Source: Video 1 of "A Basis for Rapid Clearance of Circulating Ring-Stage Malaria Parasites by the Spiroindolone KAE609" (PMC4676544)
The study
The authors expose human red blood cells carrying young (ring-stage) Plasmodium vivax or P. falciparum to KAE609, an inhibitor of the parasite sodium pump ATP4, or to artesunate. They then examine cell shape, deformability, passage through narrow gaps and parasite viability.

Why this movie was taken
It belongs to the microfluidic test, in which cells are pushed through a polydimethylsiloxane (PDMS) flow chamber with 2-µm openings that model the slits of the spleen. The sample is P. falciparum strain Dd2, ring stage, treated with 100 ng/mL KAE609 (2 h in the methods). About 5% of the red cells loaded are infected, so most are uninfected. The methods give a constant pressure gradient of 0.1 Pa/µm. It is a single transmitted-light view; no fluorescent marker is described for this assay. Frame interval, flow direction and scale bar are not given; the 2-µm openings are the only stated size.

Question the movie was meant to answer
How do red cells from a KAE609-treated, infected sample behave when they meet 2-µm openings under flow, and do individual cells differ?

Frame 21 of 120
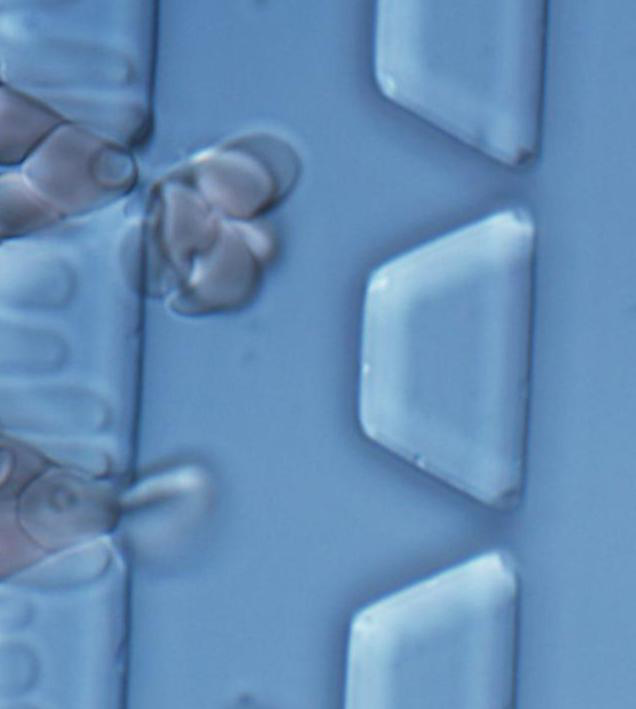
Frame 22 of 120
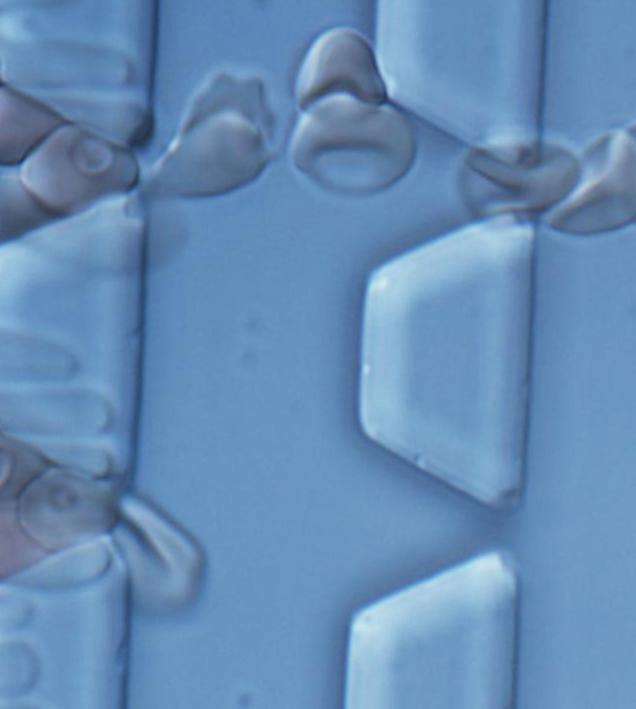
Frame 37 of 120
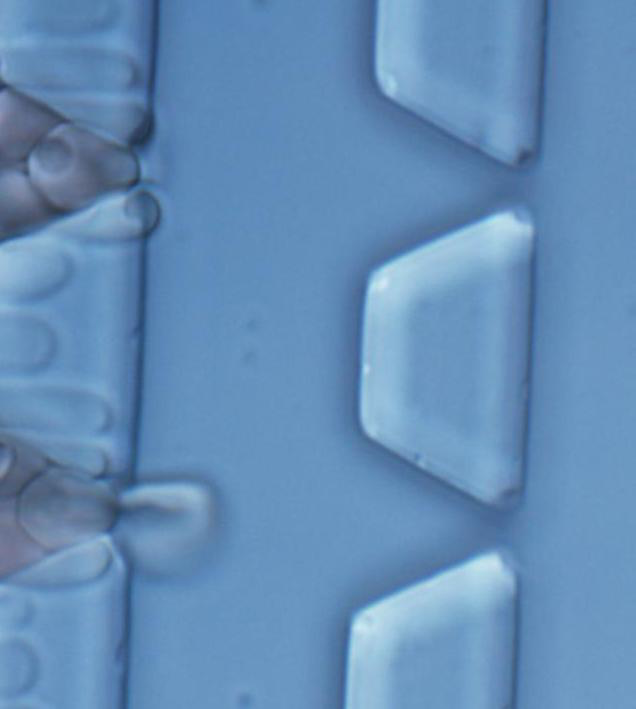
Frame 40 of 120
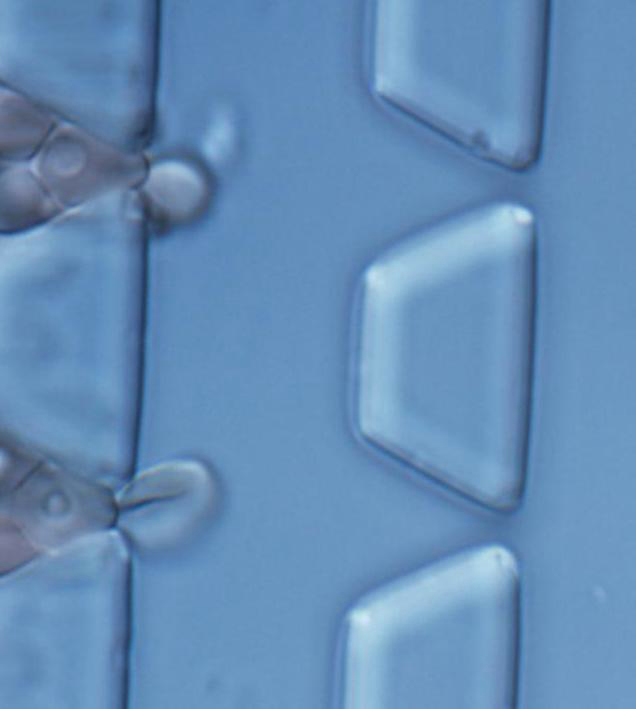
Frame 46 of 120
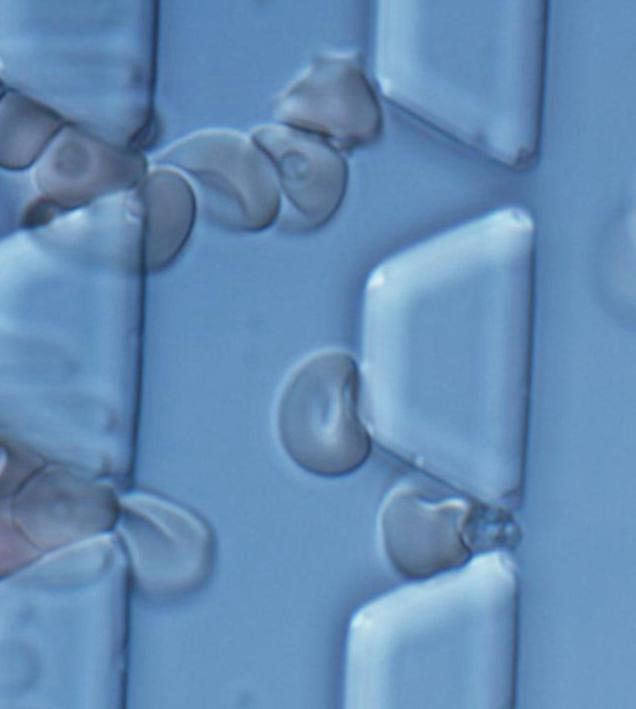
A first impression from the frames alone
Both persistently stuck lead cells carry a single compact round profile. A round profile is visible in the upper lead cell throughout. One also appears in the lower lead cell from about frame 18, with clarity that depends on focus. Only about 5% of loaded cells are infected, so finding inclusions in both long-term plugs would suggest that inclusion-bearing cells are selectively retained, if the profiles are parasites. That identity is inference. There are only two plugs, and at least one released cell, at frame 46, also shows a ring-like mark, so the association may be chance or optical.

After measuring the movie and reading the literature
Both cells plugging the slits carry round bodies
In this film of drug-treated, malaria-infected blood, the two cells seen corking two narrow slits each contain a small round body that looks like a young parasite, which fits what the paper already reports, though at least one cell with a similar mark got past.

What could not be tested comes first: nothing in the movie is stained, there is no uninfected or untreated control movie, and only two slits are in view. The identity of the round bodies and any role of the drug are therefore not tested here.

What is seen: 2 of 2 lead plugs contain one compact round body. In the upper plug it is visible by eye in 46 of 46 sampled frames, and template matching supports it at the slit tip in frames 1-21 (0.78-0.97, controls at most 0.63). In the lower plug it is sharp only at 39-44 and about 96-120; in the other frames the match is mostly near background. Contrast reverses with focus, so these are refractive objects whose visibility depends on depth.

By eye the upper body shifts from the slit tip to the rear at frames 21-25 as a burst of cells gets past. My check did not confirm this: tracking breaks at those frames, and the rear outline moves by up to 14 px instead of staying put. An exchange of the plugging cell cannot be excluded.

Most likely these are ring-stage parasites, because similar bodies appear in the paper's aspirated infected cells and its stained infected cells. This is inference, stronger for the upper plug than the lower.

Does the movie show that infected cells are selectively held? It is compatible with this but does not test it. Among roughly 13-16 sharp released cells, one has a clear double ring by eye (frame 46), though its radial profile showed no distinct rim. Another round object waits in the lower pile. Cells also emerge around the upper slit with a plug still seated, and cell outlines lie over the pillars, so some may bypass the slit in depth; that route is inference.

The paper already reports the finding. Figure 1D prints this upper plug, round body visible, as a trapped drug-affected Dd2 cell, beside trapping of about 80% for Dd2 and about 10% for the resistant line, as I read the bars. The inset's 15 s appear to match frames near 1, 40, 80 and 120, suggesting about 8 frames per second (inference), so the film shows about 15 s of retention. Untreated ring-infected cells were also selectively retained in bead filters, about 56% against 4%, so parasite-bearing plugs alone would not show a drug effect; the paper's resistant-line comparison bears on that, and its untreated control is named but not plotted.

Verdict: real, probably read correctly as parasites, and already in the paper. What remains, the second plug's body and one ring-bearing escapee, are single cases.

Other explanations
(1) Dimple, fold or contact facet of a squeezed cell. For: contrast reverses with focus; flowing cells show folds and bright crenation points; outline and profile both change at frames 21-26. Against: closed, sharp single rim lasting through many frames. ~0.07 upper, ~0.2 lower.
(2) Another cell or cell end above or below the plug. For: rounded cell outlines are visible over the pillars. Against: the profile is much smaller than a cell and stays with the plug after bursts. ~0.05.
(3) Upper lead cell exchanged at frames 21-26 for another profile-bearing cell. For: tracking breaks and the rear outline shifts. Against: intermediate profile positions by eye. ~0.15; it would not remove the profile finding.
(4) Real parasites, but chance or field selection explains 2 of 2. For: two slits, an illustrative field, a round object in the waiting pile, a ring-bearing escapee. Against: 5% loading makes 2 of 2 unlikely (0.0025 for independent random cells, an arithmetic guide only after selection). ~0.25.
(5) Retention without drug effect. Untreated young ring-infected cells were ~56% retained in bead filters against ~4% of uninfected cells. Open for this movie.

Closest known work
PMC4676544 (opened; the source, nearest): same upper cell and same claim of infected-cell trapping, with counts. Left over: the second plug's profile and one ring-bearing escapee, neither a new principle.
PMC3610737 (opened, passages): ring-infected cells retained 56.4% against 3.8% uninfected in bead filters, linked to surface-area loss and sphericity; no drug, different device.
PMC2963217 (opened): earlier bead device; a subset of ring-infected cells retained; no KAE609.
PMC4628286 (opened, passages): ATP4-targeting NITD246 and (+)-SJ733 gave the greatest rigidity at 2.5-um constrictions; trophozoites, not rings.
PMC6990122 (opened, passages): review citing the source; normal red cells easily cross 2-um slits.
PMC5031340 (title and opening only): splenic retention of ring-infected cells in sickle trait.

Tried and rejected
Circle detector: not specific, pillars score like plugs. Template matching: clear for the upper plug in frames 1-21 and part of 46-69, and for the lower at 39-44 and 103-120; inconclusive elsewhere. Step tracking and outline registration through frames 21-26: came out against my earlier wording that the profile moved within a static outline, so that claim is withdrawn as measured and kept only as a reading by eye. Counting passing cells: image difference could not separate overlapping cells; an eye count gives about 13-16 sharp released cells, 1 clear ring, not blinded. Radial profile of the frame-46 ring: no distinct rim at the chosen centre.

